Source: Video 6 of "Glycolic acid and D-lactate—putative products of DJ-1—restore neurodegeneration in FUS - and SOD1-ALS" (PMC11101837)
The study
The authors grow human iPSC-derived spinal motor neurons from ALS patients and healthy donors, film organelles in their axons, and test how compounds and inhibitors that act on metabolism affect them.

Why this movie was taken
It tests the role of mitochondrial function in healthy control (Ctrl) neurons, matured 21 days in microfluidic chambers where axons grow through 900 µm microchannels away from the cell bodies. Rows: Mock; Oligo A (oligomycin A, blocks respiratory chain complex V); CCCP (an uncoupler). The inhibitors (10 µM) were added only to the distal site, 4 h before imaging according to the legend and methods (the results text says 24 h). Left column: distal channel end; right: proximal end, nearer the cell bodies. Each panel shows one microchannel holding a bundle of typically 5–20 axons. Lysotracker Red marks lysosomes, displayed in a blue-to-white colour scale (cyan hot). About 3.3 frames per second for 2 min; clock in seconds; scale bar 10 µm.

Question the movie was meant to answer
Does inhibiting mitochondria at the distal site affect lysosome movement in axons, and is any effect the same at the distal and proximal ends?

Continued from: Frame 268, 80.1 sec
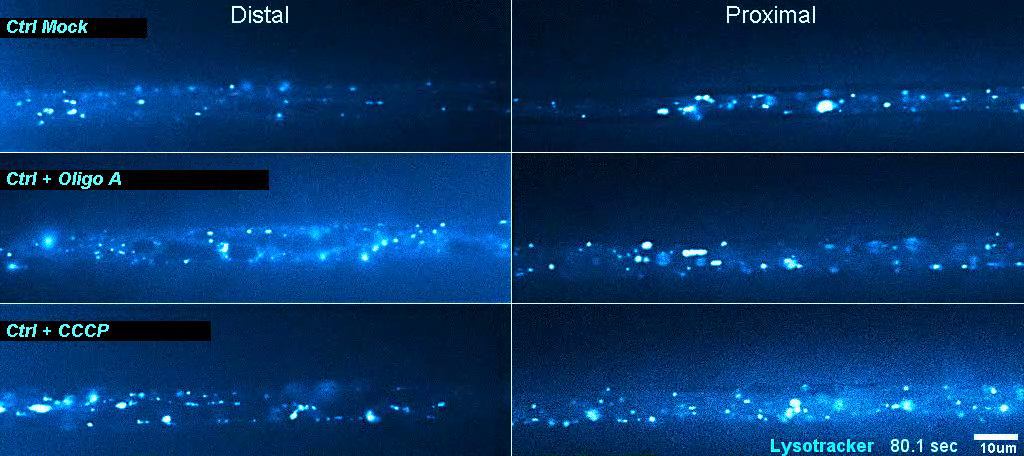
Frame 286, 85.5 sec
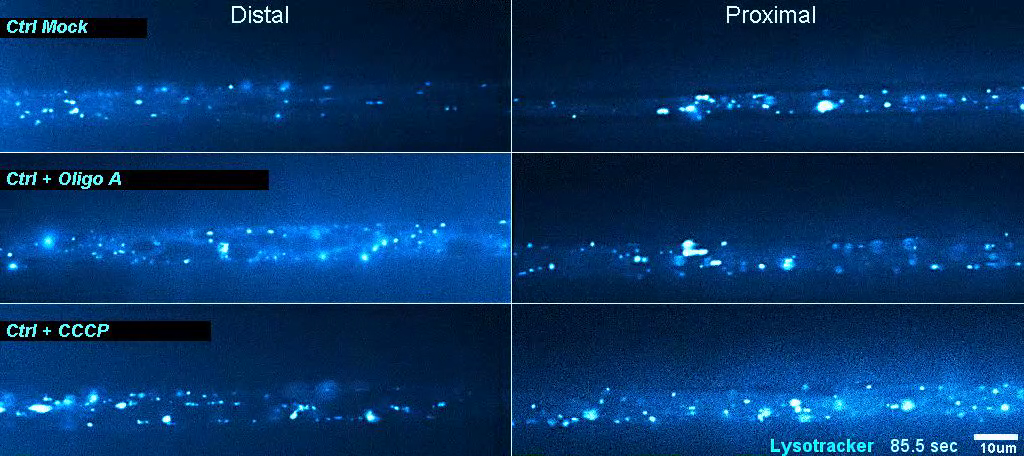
Proximal axons in the Oligo A channel start another run of bulky cargo toward the cell-body side. A bright, rounded lysosome speeds up to just under 2 µm/s and covers about 9 µm before its signal meets the fixed rod-shaped cluster. On the way it passes a parked hazy body, which then sets off in the same direction, travelling about 3 µm at roughly 1 µm/s. The timing could be coincidence between neighbouring axons, or contact might have freed the hazy body; it was not carried along as one unit, because the bright lysosome pulls ahead. Whether the bright one docks at the rod or merely overlaps it is not yet clear.

The long-parked lysosome that began creeping outward moves 2–3 µm and blends into the bright cluster's signal, by docking or overlap. In another track a lysosome runs about 5 µm outward at 1 µm/s.

Proximal CCCP lysosomes run up to 10 µm toward the cell-body side at 2 µm/s. Distal Mock axons run three lysosomes 10–11 µm outward at about 2 µm/s, one of them bright, while distal Oligo A and CCCP lysosomes keep their fixed pattern. The comparison at the dosed end stays sharp.

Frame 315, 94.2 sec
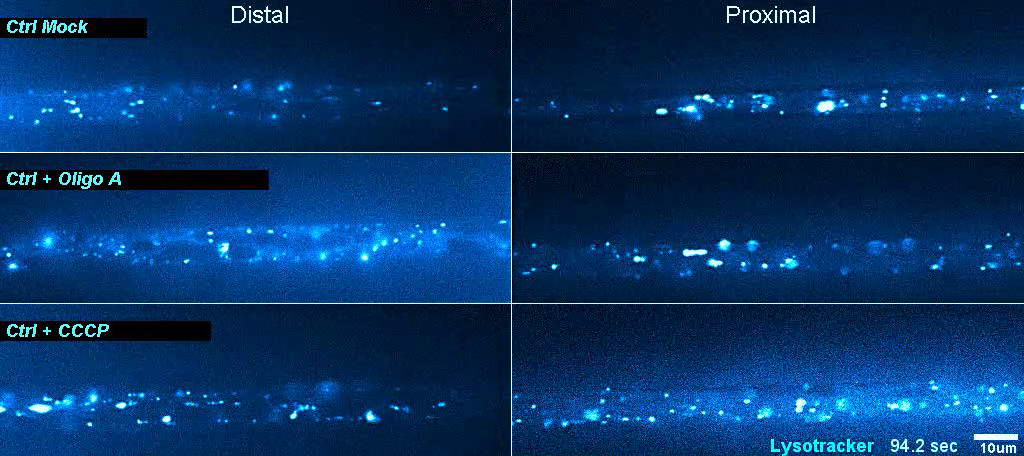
Proximal Oligo A axons resolve the question of docking at the rod-shaped cluster: the bright, rounded lysosome only overlapped it. It moves on at about 1 µm/s, speeds up to nearly 2 µm/s and, after about 8 µm toward the cell-body side, parks where a small punctum was waiting. A hazy body then emerges from the combined signal and runs another 6 µm the same way at about 2 µm/s. Probably two organelles had travelled superimposed or loosely linked, and only one kept its motors engaged, although fission cannot be excluded. Just below, a short rod divides into two puncta, one parked and the other advancing about 6 µm, while the hazy body that set off earlier creeps up to the parked one.

In proximal CCCP, one lysosome appears to run about 16 µm toward the cell-body side at roughly 2 µm/s, so transport there has not faded.

Distal Mock axons keep up long runs, mostly outward by up to 14 µm, with one lysosome travelling about 13 µm toward the cell body; distal Oligo A and CCCP lysosomes remain fixed.

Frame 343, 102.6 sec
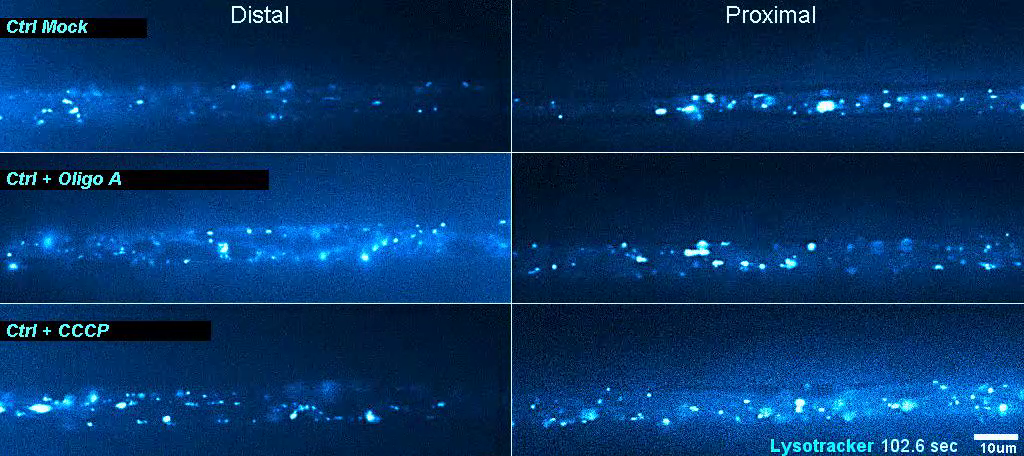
Proximal Oligo A axons keep one long retrograde run going while a neighbouring lysosome backs up. The hazy body that emerged last time travels a further 13 µm or so toward the cell-body side, starting near 2 µm/s and settling around 1.5 µm/s. On the way it sharpens into a compact, bright lysosome, so its haze was probably defocus rather than low acidity; that need not hold for the larger hazy bodies, which stay parked. The bright lysosome it left behind drifts about 4–5 µm outward until it overlaps the rod-shaped cluster again. A change in the balance between kinesin and dynein on the same organelle would explain that reversal, though recoil of a tether is possible.

Proximal Mock and CCCP bundles each send a lysosome 13–15 µm toward the cell body at over 1.5 µm/s, and in CCCP another appears in the last 3 s, racing outward at nearly 4 µm/s. Distal Mock axons again run many lysosomes outward, up to 13 µm, and one about 15 µm toward the cell body. Prominent lysosomes in distal Oligo A and CCCP remain fixed, leaving the local arrest intact past 100 s.

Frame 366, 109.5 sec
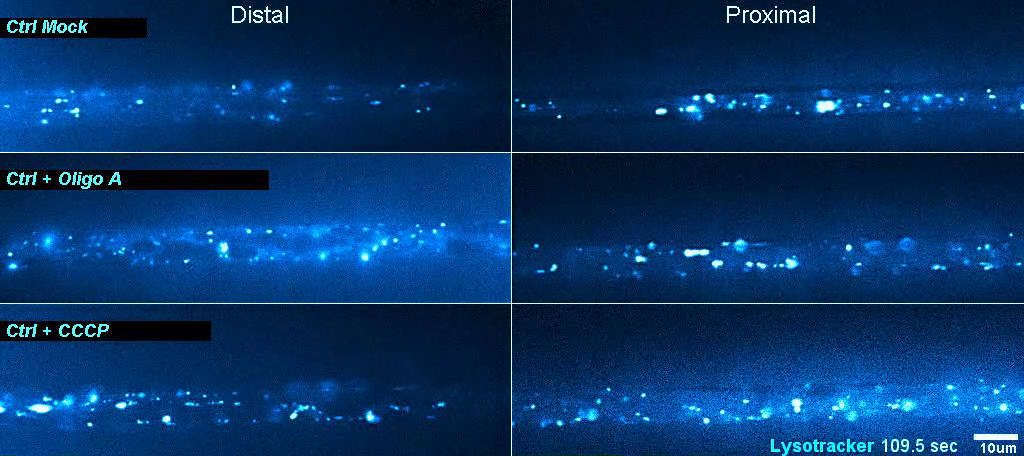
Proximal axons of both treated channels now carry the fastest lysosomes so far. In Oligo A and in CCCP, one punctum each races about 29 µm outward in 7 s, at 4.2–4.3 µm/s and almost without pause, consistent with kinesin. Axons whose distal ends have lost motility can still power such runs here.

Proximal Oligo A axons also send a lysosome back toward the cell body, probably the one that had just backed up to the rod-shaped cluster. It leaves the cluster, creeps, then speeds up, covering about 8 µm. If it is the same organelle, this second reversal favours shifting kinesin–dynein balance over tether recoil, although overlap at the rod blurs identity. A thin signal several micrometres long extends ahead of it and moves with it, possibly a membrane tubule drawn out by motors, or a second organelle closely aligned. Farther along, the compact bright lysosome continues about 8 µm the same way.

Proximal Mock moves one lysosome about 8 µm. Distal Mock axons run lysosomes outward by up to 14 µm at 2 µm/s, while distal Oligo A and CCCP lysosomes remain fixed.

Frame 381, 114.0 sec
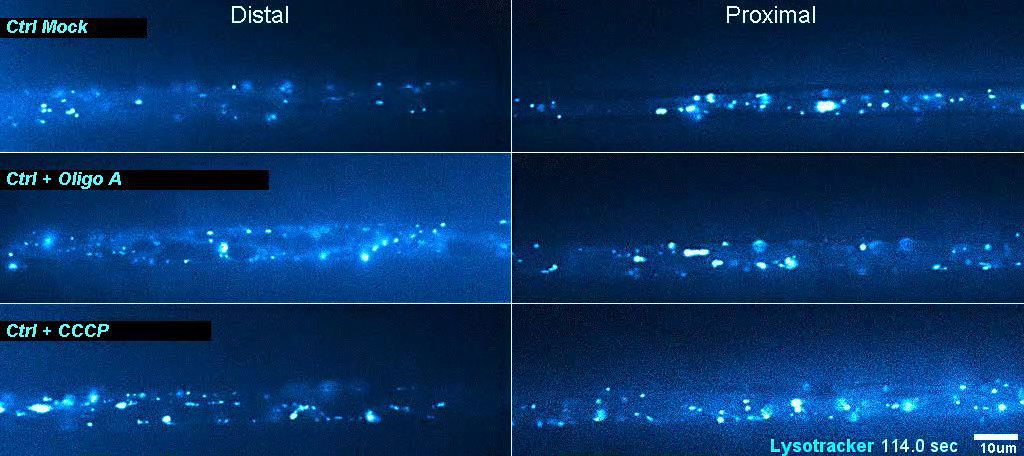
Proximal axons in both treated channels continue two-way traffic nearly two minutes in. The fast outward runners persist: the one in Oligo A covers about 12 µm more at 4 µm/s until it blends into a bright cluster, and the one in CCCP about 19 µm at a similar or slightly higher speed. Such sustained kinesin-like runs need a steady ATP supply along the proximal axon.

In Oligo A, a large, hazy body advances about 4 µm toward the cell body, almost all in the first 2 s, then stalls, leaving a small punctum parked behind it. The thin signal ahead becomes a faint streak no longer clearly joined to it, which weakens my membrane-tubule suggestion and favours a separate, aligned organelle. A bright lysosome just past the rod-shaped cluster travels 4–5 µm the same way at a steady 1 µm/s, and another farther along covers about 3 µm.

Proximal Mock lysosomes move up to 6 µm, and distal Mock lysosomes run up to 7 µm, nearly all outward. Distal Oligo A and CCCP lysosomes stay fixed, so motility still fails only where the inhibitors were applied.

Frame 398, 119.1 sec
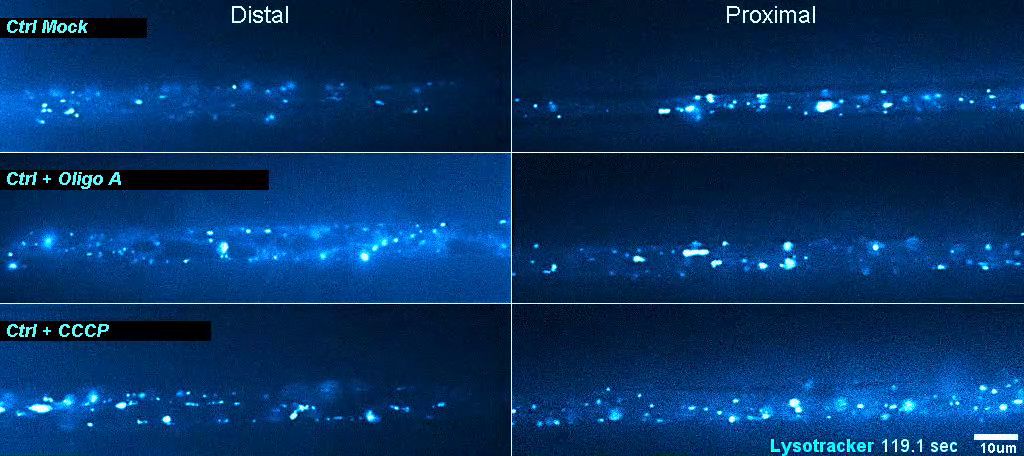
Proximal Oligo A axons are still hauling bulky cargo as the movie ends. The large, hazy body seen stalling last time resumes, covering about 6 µm toward the cell-body side and slowing from roughly 2 to below 1 µm/s. It becomes compact and bright, so defocus probably explains its haze too, weakening my suggestion that the larger hazy bodies are less acidic. Behind it, a lysosome jumps about 3 µm to the rod-shaped cluster within 2 s and parks. In proximal CCCP, the fast outward lysosome adds about 22 µm, for a total of some 80 µm at over 4 µm/s, while others run up to 10 µm toward the cell body.

Distal Mock lysosomes still run up to 8 µm outward, but prominent distal Oligo A and CCCP lysosomes never left their places over two minutes; one small Oligo A lysosome and a few faint puncta were the exceptions. Blocking mitochondria therefore seems to arrest lysosomes locally, perhaps through ATP loss, while proximal transport continues. One channel per condition and no ATP readout leave magnitude and mechanism open.

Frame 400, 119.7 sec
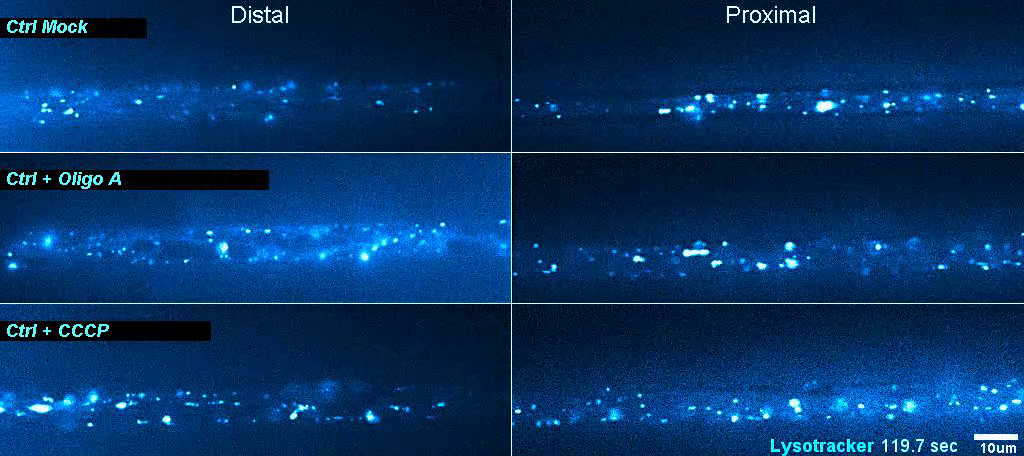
The arrest at the treated end holds to the last frame, but 0.6 s is too short to add much: even a 1 µm/s run covers only about half a micrometre. No distal Oligo A or CCCP lysosome is under way, whereas a few distal Mock lysosomes already in motion shift another 1–1.5 µm outward. Most lysosomes elsewhere keep their positions, as expected for so brief a step.

Proximal axons still show transport. In CCCP the fast outward lysosome covers about 2 µm more, and others edge about 1 µm toward the cell body. In Oligo A, one compact, bright lysosome edges about 0.6 µm the same way, a pace compatible with dynein, while faint haze around it lags behind. If this is the body I described as sharpening into focus, it may instead be a small lysosome overlapping a separate hazy organelle, so my defocus explanation is less certain. The larger bodies nearby and the rod-shaped cluster stay parked.

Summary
Motor axons move lysosomes along microtubules, outward by kinesin and toward the cell body by dynein. Both motors need ATP, and the V-ATPase uses it to keep the lumen acidic enough to hold Lysotracker. Distal Mock axons were as busy as any: tracking gave about 70 runs of 8 µm or more in 2 min, mostly outward, including a convoy of four or five lysosomes (28–53 s), with some long runs toward the cell body (10–28 s). The same measure gave three in distal Oligo A, all outward, and none in distal CCCP. The clearest exception to the arrest was one small Oligo A lysosome that travelled about 36 µm outward before 52 s.

Proximal Oligo A and CCCP axons each made about 60–70 such runs, mostly retrograde at 1–3 µm/s, with rarer outward runs at 3–4 µm/s (Oligo A 33–51 s; both channels after 99 s). Proximal Mock made about 27, around parked bright bodies. Local ATP loss could explain the distal arrest, but ATP was not measured.

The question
The movie answers it well for these channels. Lysosomes at the treated distal ends almost stopped with either drug, while distal Mock and both treated proximal ends kept moving, so the effect looks local. Compare the three distal panels at 28–53 s and 55.5–62.1 s, then the treated proximal panels over the same times. Earlier work likewise found that distal oligomycin A cut distal motility and left the proximal end mostly unaltered (PMC6233479). In the companion JC-1 movie, distal mitochondria show the low-potential signal with both drugs and proximal ones do not. Limits: one channel per condition and no pre-treatment view; the dominant direction also differs between control channels in the paper's other movies, so the outward bias here is not general. CCCP can also affect lysosomes directly, and microtubule damage or tethering remain possible.

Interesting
1. Arrested distal lysosomes retain Lysotracker, even in CCCP, at a steady level for two minutes. Motility may fail before acidity, perhaps because little ATP is needed to maintain an established gradient. Retention is clear, but normal pH is not shown. Ratiometric pH and ATP sensors, imaged from inhibitor addition, would test the order.

2. Arrest is not the obvious outcome of losing mitochondrial ATP. Other neuronal vesicles can be driven by glycolytic enzymes they carry (PMC5078996). Perhaps these lysosomes lack that supply, reversed ATP synthase drains ATP in CCCP, or damage is broader; oligomycin alone usually raises mitochondrial potential, yet the companion movie shows it low. Distal ATP imaging, added glucose or ATP rescue, and a microtubule marker would separate these. Confidence in local arrest is high, in its cause low.

3. Proximal lysosomes park, restart and probably reverse beside running neighbours (the rod-shaped cluster, 94–110 s). Stop-and-go is clear; one organelle reversing is moderately likely, since overlap blurs identity. Motor recruitment or anchoring on individual organelles could explain it. Sparse labelling of single axons with LAMP1, plus microtubule and motor-adaptor markers, would test this.

